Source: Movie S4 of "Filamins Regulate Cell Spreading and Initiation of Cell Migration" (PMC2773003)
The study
The authors reduce filamins, a family of actin-crosslinking proteins (FLNa, FLNb, FLNc), in human HT1080 fibrosarcoma cells by shRNA or by expressing ASB2α, and film the cells on fibronectin. ASB2α is part of an E3 ubiquitin ligase complex, already known to send FLNa and FLNb for proteasomal degradation.

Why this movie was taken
HT1080 cells were transiently transfected with GFP-ASB2α, detached after 20 h and seeded on dishes coated with 5 µg/ml fibronectin. Unattached cells were washed off after 10 min and imaging began 1 h after plating. Expressing and non-expressing cells share the field. Single-panel phase contrast, 10× objective, one frame per 5 min for 5 h; printed clock 0 to 300 min. Cells were then fixed and stained for FLNa. White outlines in the last frame mark ASB2α-expressing cells; the caption also mentions outlines in an immunofluorescence image. Scale bar 20 µm.

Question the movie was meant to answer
How do the outlined ASB2α-expressing cells compare with the other cells in the field in movement, shape and spreading over 5 h?

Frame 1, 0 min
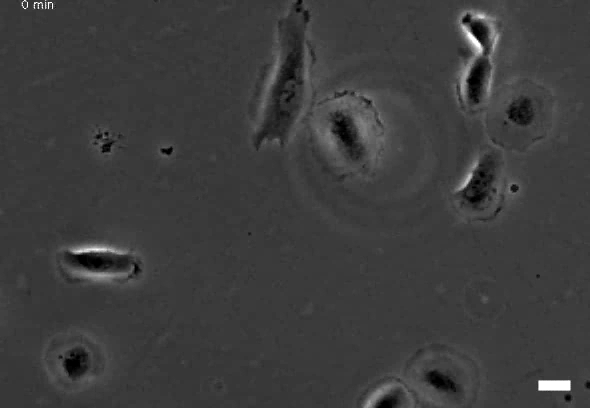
HT1080 fibrosarcoma cells crawl on fibronectin by binding it through integrins, pushing out actin-filled lamellae and using myosin to pull the rear along. Filamins crosslink actin filaments into networks and bind integrin β tails, so they could influence how a cell spreads, keeps its shape and breaks symmetry to move. ASB2α directs its ubiquitin ligase complex to FLNa and FLNb, so transfected cells should have lost much of both after more than 20 h. Untransfected neighbours serve as controls on the same fibronectin, and the movie asks whether the two groups diverge over 5 h.

One hour after plating, the cells have attached but are at different stages of spreading and polarizing. Several have spread almost radially, with a thin lamella all round a thick, phase-dark centre; in the close-up, one carries dark, irregular folds along part of its rim, probably membrane ruffles from active actin assembly. Others have already broken symmetry: one is long with a ragged end, another has a broad lamella on one side, and narrow, bright-edged cells are thicker and less spread. Phase contrast does not reveal ASB2α, and round shape alone cannot identify expressing cells, since normal cells also pass through it. A single frame cannot show movement either.

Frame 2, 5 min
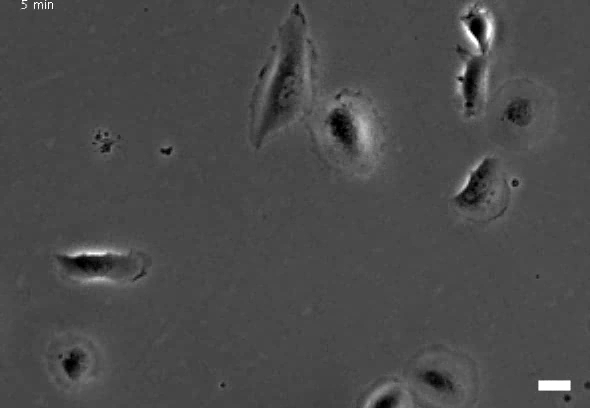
The polarized and ruffling cells are remodelling their edges within five minutes, while several radially spread cells hardly change. The long cell has drawn its ragged, forked end into a single tapered point and widened the thin sheet along one flank, as expected if myosin contraction and adhesion release tidy one edge while actin assembly extends another. The cell with a one-sided lamella is now a clearer fan with a taut, concave back, and the narrow cell lying alone has pushed a small ruffled lamella from one end as its other end sharpens.

The ruffling round cell has lost most of the folds along its rim, keeping a few at one end, and its central body looks shorter and thicker. Ruffles commonly fold back and dissolve within minutes, so this is probably turnover, though a slight focus change may hide faint folds. The quiet discs could be filamin-depleted or simply slow to polarize; one interval cannot separate these.

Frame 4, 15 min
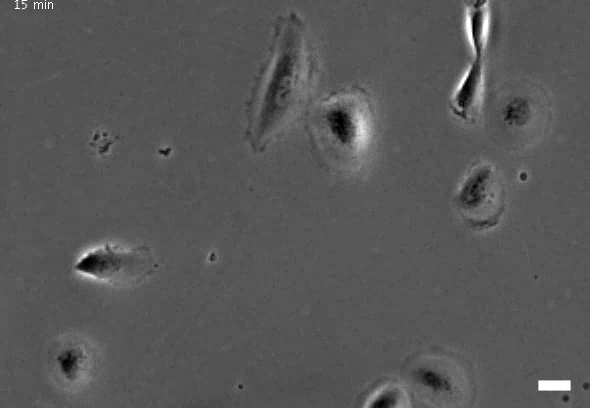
The polarized cells are now converting shape asymmetry into displacement or a new direction, while the flat discs stay put. In the lone narrow cell, the rear has pulled in by about 12 µm, mostly in the last five minutes, while the front lamella advanced less, leaving the cell shorter, wider and sharply pointed behind. Myosin contraction probably released rear adhesions faster than actin assembly could extend the front.

The fan-shaped cell is reorienting: its ruffle has shifted along the rim and its taut, concave back has relaxed into a rounded edge with a thin margin, so that early polarity was not stable. The two narrow cells taper toward each other at their contact, and the lower one now carries a ruffled foot at its far end. They may be sisters pulling apart or neighbours repelling after contact.

The discs keep their lamellae and positions, but ten more minutes still cannot separate filamin loss from slow polarization.

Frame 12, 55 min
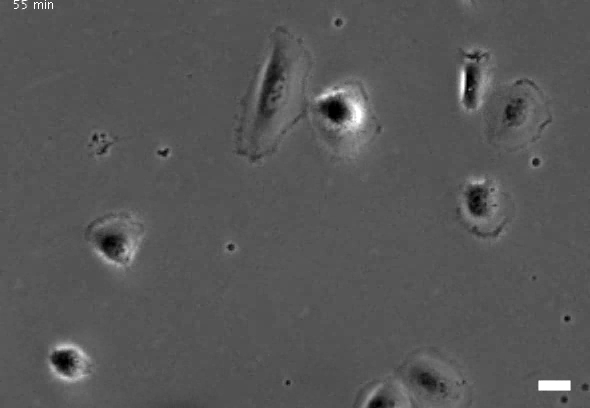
The motile cells keep losing and rebuilding polarity, while some discs begin to change. The lone cell pulled in its pointed rear by 30 min, became a ruffling disc, then formed a fan with its lamella on a new side and a tail nearly opposite. Actin assembly and myosin contraction were probably reassigned around the cortex. The two narrow cells separated between 20 and 30 min; the lower one then shifted its ruffles from the far end to the end facing its former partner, a reversal that argues against sustained contact repulsion.

The disc beside it developed an angular, ruffled outer edge from about 40 min, without moving its nucleus, so slow polarization fits better than fixed inactivity. The isolated disc did the opposite after 40 min: its lamella withdrew and its body became compact and bright-edged, from contraction, weakened adhesion or perhaps pre-mitotic rounding. The disc in the pair stays spread and in place. Expressing cells still cannot be identified.

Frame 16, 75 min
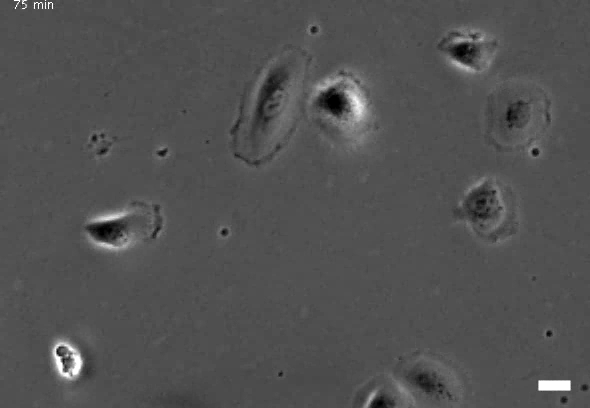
The lone cell turns its migration axis by about 90 degrees, choosing a new front by competition between protrusions. By 60 min its broad lamella had given way to rival corners; by 70 min the old tail had pulled in while one corner spread, and it now ends in a ruffled lamella, with the opposite corner as the new tail. Actin assembly probably reinforced the winner while myosin contraction withdrew the rest.

The narrow cell now crawls away from the disc beside it, its rear advancing about 27 µm and its ruffled front roughly half that, as it broadens into a fan. That disc becomes rounder again without moving its nucleus, which weakens my slow-polarization reading. The paired disc stays put.

The isolated, compacting cell has rounded to a refractile body by 65 min, then become lumpy. Blebbing from cortical contraction, perhaps early apoptosis, now fits better than smooth mitotic rounding, but neither is proven, nor is any link to ASB2α.

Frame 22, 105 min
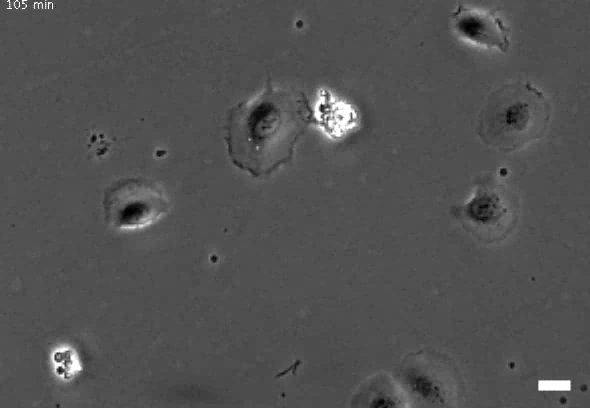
A second cell abruptly loses its spread shape, probably because its cortex contracts as its adhesions fail. Until 90 min, the thick cell beside the elongated cell narrows to a point facing this neighbour; by 95 min it is a refractile, blebbing body, then an irregular cluster of blebs. The isolated rounded cell keeps reshaping its blebs without dividing, making mitosis less likely. Apoptosis is plausible for both. Filamin-deficient melanoma cells also bleb, as membrane separates from a weak cortex, but neither cell's ASB2α status is known.

The elongated neighbour shortens and widens into a polygon, its ruffled lamella reaching the blebbing cell by 105 min; this may be relaxed polarity rather than attraction.

The lone cell turns again: its tail retracts by 90 min, its lamella shifts to a flank, and its body moves about 20 µm. The narrow cell crawls about 15 µm farther from its disc, while both discs stay spread and in place, so the motility contrast persists.

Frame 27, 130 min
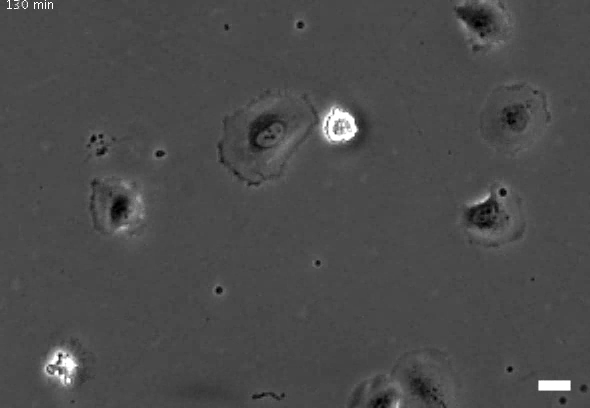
The elongated cell is flattening into a broad, scallop-edged sheet: by 120 min its upper spike is gone, its outline has enlarged and its nucleoli stand out clearly. Actin protrusion is probably outpacing contraction around most of the rim, with its nucleus shifting less than 10 µm. A once-elongated cell can therefore become nearly discoid, so that shape alone is weak evidence of filamin loss.

Its blebbing neighbour pulls its large blebs in and is a compact, refractile ball by 120 min. This weakens my apoptosis reading for that cell: recovery or mitotic rounding is possible again. The isolated cell still has large blebs.

The lone cell tests several corners at 115 min, then restores a front opposite its pointed rear. Its body advances about 10 µm as that rear withdraws by 130 min, consistent with protrusion followed by contraction.

The disc between the two polarized cells shifts small ruffles around its rim without moving its nucleus. It still assembles actin but apparently fails to stabilize one front; the paired disc also stays put.

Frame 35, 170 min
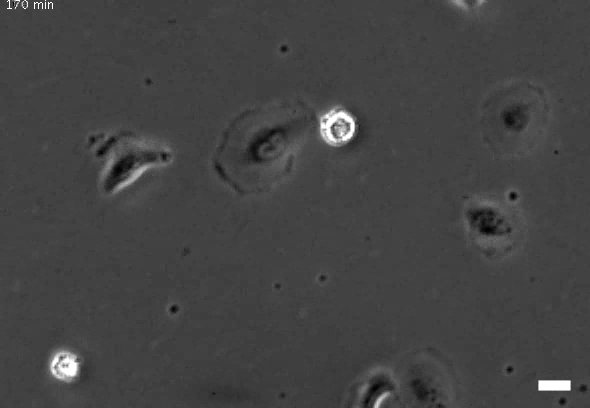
The lone cell reverses its dominant front and then turns about 90 degrees more, covering ground while the discs do not. Its rival corners merge by 145 min into one lamella on the former rear side. By 155 min protrusion shifts to a flank, and the body then moves about 20 µm that way in 15 min, ending as a crescent with a taut concave rear. Local actin assembly probably selected the new front, with contraction along the rear arc.

The disc between the two polarized cells stays within a few micrometres of its starting place, as one flanking cell largely leaves the field and the other loses its concave edge. The paired disc also stays while its partner draws up a taut rear.

The flattened, once-elongated cell regains some asymmetry, its body tapering toward the rounded neighbour as the far rim spreads. That neighbour stays smooth and undivided. The isolated cell resorbs most of its blebs by 145 min, so my apoptosis reading weakens there too; recovery or mitotic rounding remain possible.

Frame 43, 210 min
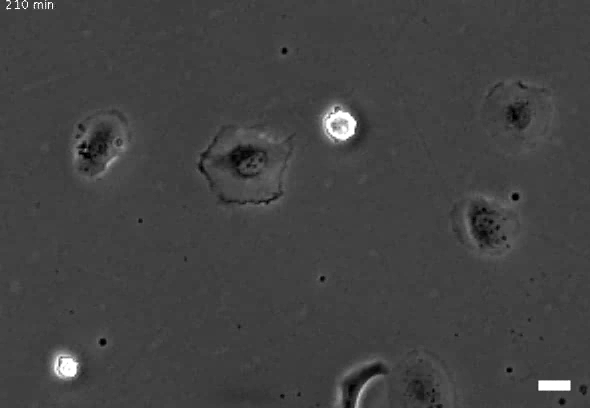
The lone cell is still crawling by pulling in its rear abruptly, and it sweeps up particles it has run onto. It narrows its crescent body into a tail pointing toward the flattened cell by 185 min, then withdraws it about 16 µm in five minutes while its front barely advances, probably by myosin pulling on failing adhesions. The particle at its tail leaves its former place on the dish, and by 205 min dark granules and a small ring-like body lie on or in the respread, oval cell, about 20 µm from where it began. Uptake and surface dragging look alike here.

The flattened cell also completes a step: after 195 min its taper toward the rounded neighbour withdraws and its nucleus shifts about 15 µm away. Its nearly straight edges now run between corners, probably held by adhesions and contractile tension. Sharper focus from 205 min partly explains the clearer rims and nucleoli.

The narrow cell leaves the field. The fan-shaped cell opens a lamella on its previously taut side but hardly moves. Both discs keep their places, while the paired disc's partner lengthens its concave arc.

Neither rounded cell divides or respreads after 90 min or more, making normal mitosis unlikely; dying or persistent detachment remains possible.

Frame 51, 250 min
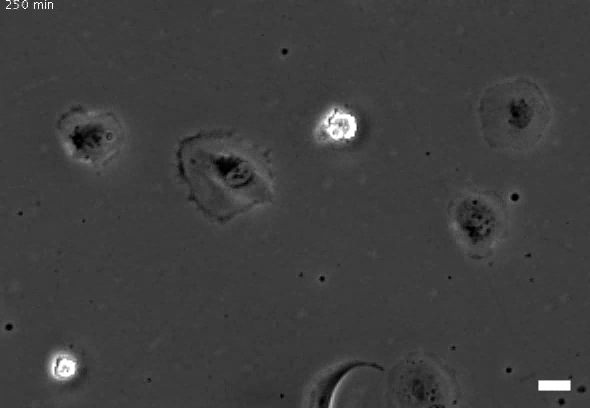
The flattened cell now sets up a front facing the lone cell and crawls that way, away from its rounded neighbour. Its outline turns jagged by 225 min without an obvious change in area; the margin then pushes out unevenly at 235 to 240 min and smooths into a broad, curved lamella by 245 min. By 250 min that front has gained about 15 µm, the opposite margin has withdrawn similarly and the nucleus has followed by roughly 10 µm. Actin assembly probably rebuilt the polygon's stalled corners into one front as contraction drew in the rear.

The lone cell's taut edge swings around its rim until 230 min, then respreads as a lamella; the cell shifts under 10 µm and ends nearly discoid. The paired disc's partner advances about 20 µm, drawing its concave rear into a long arc still anchored beside the disc. Both discs' nuclei stay put, and the unpaired disc loses its ruffles.

The rounded neighbour extends a lump by 245 min, either renewed blebbing or early respreading; the isolated cell remains rounded.

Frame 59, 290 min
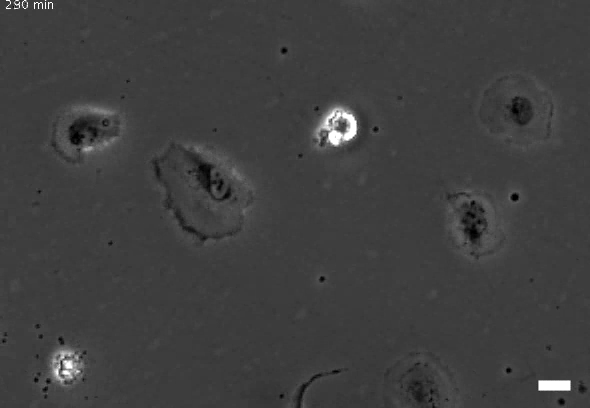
The flattened cell completes another crawling cycle. It pulls in the side facing its rounded neighbour by 265 min, leaving a taut, bright-edged rear close behind the nucleus. A broad, scalloped lamella meanwhile advances on the opposite side, and the nucleus follows by about 15 µm. A corner that briefly extends at 275 min withdraws, so actin assembly probably holds one front while contraction clears its rivals.

The lone cell contracts, pushes a lamella toward the flattened cell from 265 to 275 min, then reopens its opposite side by 290 min, gaining little ground. The paired disc's partner withdraws its rear tip about 20 µm from the disc, ending the anchorage, and leaves only a thin arc in the field. Both discs remain spread and in place.

The isolated cell turns granular and less refractile by 285 min as small particles cluster round it, which suggests breakup and makes recovery or mitosis unlikely. The rounded neighbour's lump persists as separate blebs, favouring blebbing over respreading. ASB2α status remains unknown for all.

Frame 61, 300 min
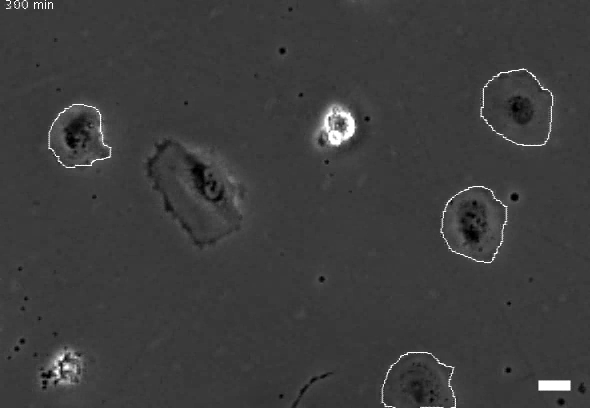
ASB2α expression can now be assigned to four spread cells: both discs, the lone cell and the fan-shaped cell beside the unpaired disc. FLNa staining of the same field agrees: the flattened cell stains brightly and the departing partner's arc also stains, whereas FLNa is undetectable in the unpaired disc, the lone cell and the visible part of the paired disc, with only a trace near the fan-shaped cell's nucleus. ASB2α has therefore probably driven FLNa loss here; FLNb was not stained.

The discs' stable nuclei and near-radial lamellae fit impaired polarization after filamin loss. The lone cell corrects my treatment of it as the motile contrast: a cell without detectable FLNa can still protrude, contract and crawl, ending about 80 µm from its start after repeated turns. Its front direction is poorly sustained, but its travel is not small. It now withdraws its extension toward the flattened cell by roughly 10 µm, leaving a small corner.

The FLNa-positive flattened cell keeps a broad, ruffled front, advancing up to about 5 µm as its rear follows, and the partner's trailing arc keeps withdrawing.

The isolated cell collapses into irregular granules, supporting death. Neither rounded cell is outlined, but neither place shows FLNa stain either; the cells may lack FLNa or have washed away during fixation, so their blebbing can be neither credited to ASB2α nor cleared of it.

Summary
HT1080 cells crawl when actin assembly extends a front, integrins grip fibronectin and contraction retrieves the rear; filamins could link actin to integrins and help stabilize this polarity. At 0 min, four cells are spread more or less radially while others are elongated or fan-shaped. Between 15 and 170 min, the lone cell repeatedly rebuilds its front. The once-elongated cell flattens by 130 min, then forms a directed lamella by 245 min and crawls on it. Two of the radial cells round up and bleb by about 65 and 95 min; one breaks up by 300 min. The outlines at 300 min mark two discs, the fan-shaped cell and the lone cell as ASB2α-expressing. The movie then closes with FLNa staining of the same field: the once-elongated cell is bright, while the outlined cells show none or, in the fan-shaped cell, a trace near the nucleus.

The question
The movie answers partly. Three of four outlined cells move little over 5 h: the unpaired disc hardly at all, the paired disc about 10 µm and the fan-shaped cell about 20 µm. At 300 min the three fully visible outlined cells are nearly round (length about 1.1 to 1.2 times width) and cover about 1,200 to 1,800 µm². The FLNa-rich, once-elongated cell covers about 2,500 µm² when stained, is about 1.7 times as long as wide and has a broad front. A second FLNa-positive cell, the paired disc's partner, is crawling out of the field. This fits impaired polarization and smaller spread area after filamin loss.

However, the outlined lone cell ends about 80 µm from its start, as far as the once-elongated cell (about 75 µm). Sampled every 15 min, it takes roughly 160 µm of path to get there, against about 105 µm, so what it lacks is a steady direction rather than motility. The discs had also spread before filming. Only one healthy control stays fully in view, the narrow cell's status is unknown, and GFP and FLNb are not shown. In a companion movie of cells with FLNa and FLNb both knocked down, one outlined disc also stays in place for 5 h while another outlined cell is spindle-shaped, so both behaviours occur without ASB2α.

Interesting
The expressing cells differ: one crawls about 80 µm while a disc stays put, although FLNa is undetectable in both. Residual FLNb or FLNc, or different ASB2α levels, might explain this; FLNc is itself a reported ASB2α target (PMC3423375), so it need not be spared. The difference is clear, its cause speculative. Tracking many cells and measuring GFP and all three filamins in each would test it.

The lone cell reaches two groups of particles at about 165 min. After its tail retracts at 190 min they are gone from the dish, and dark granules and a small ring-like body travel with the cell. It may have engulfed them or dragged them along its surface. Contact is fairly certain, uptake is not. Fluorescent beads with a surface-quenching dye and confocal imaging would distinguish these.

The two blebbing cells, both radially spread at first, are not outlined, yet neither place shows FLNa staining. They may have lacked FLNa, whose deficiency promotes blebbing in melanoma cells (PMC7714767), or simply been lost during fixation. Death is likely for the isolated cell and uncertain for the other. Live GFP imaging with a caspase reporter and membrane-integrity dye would test this.

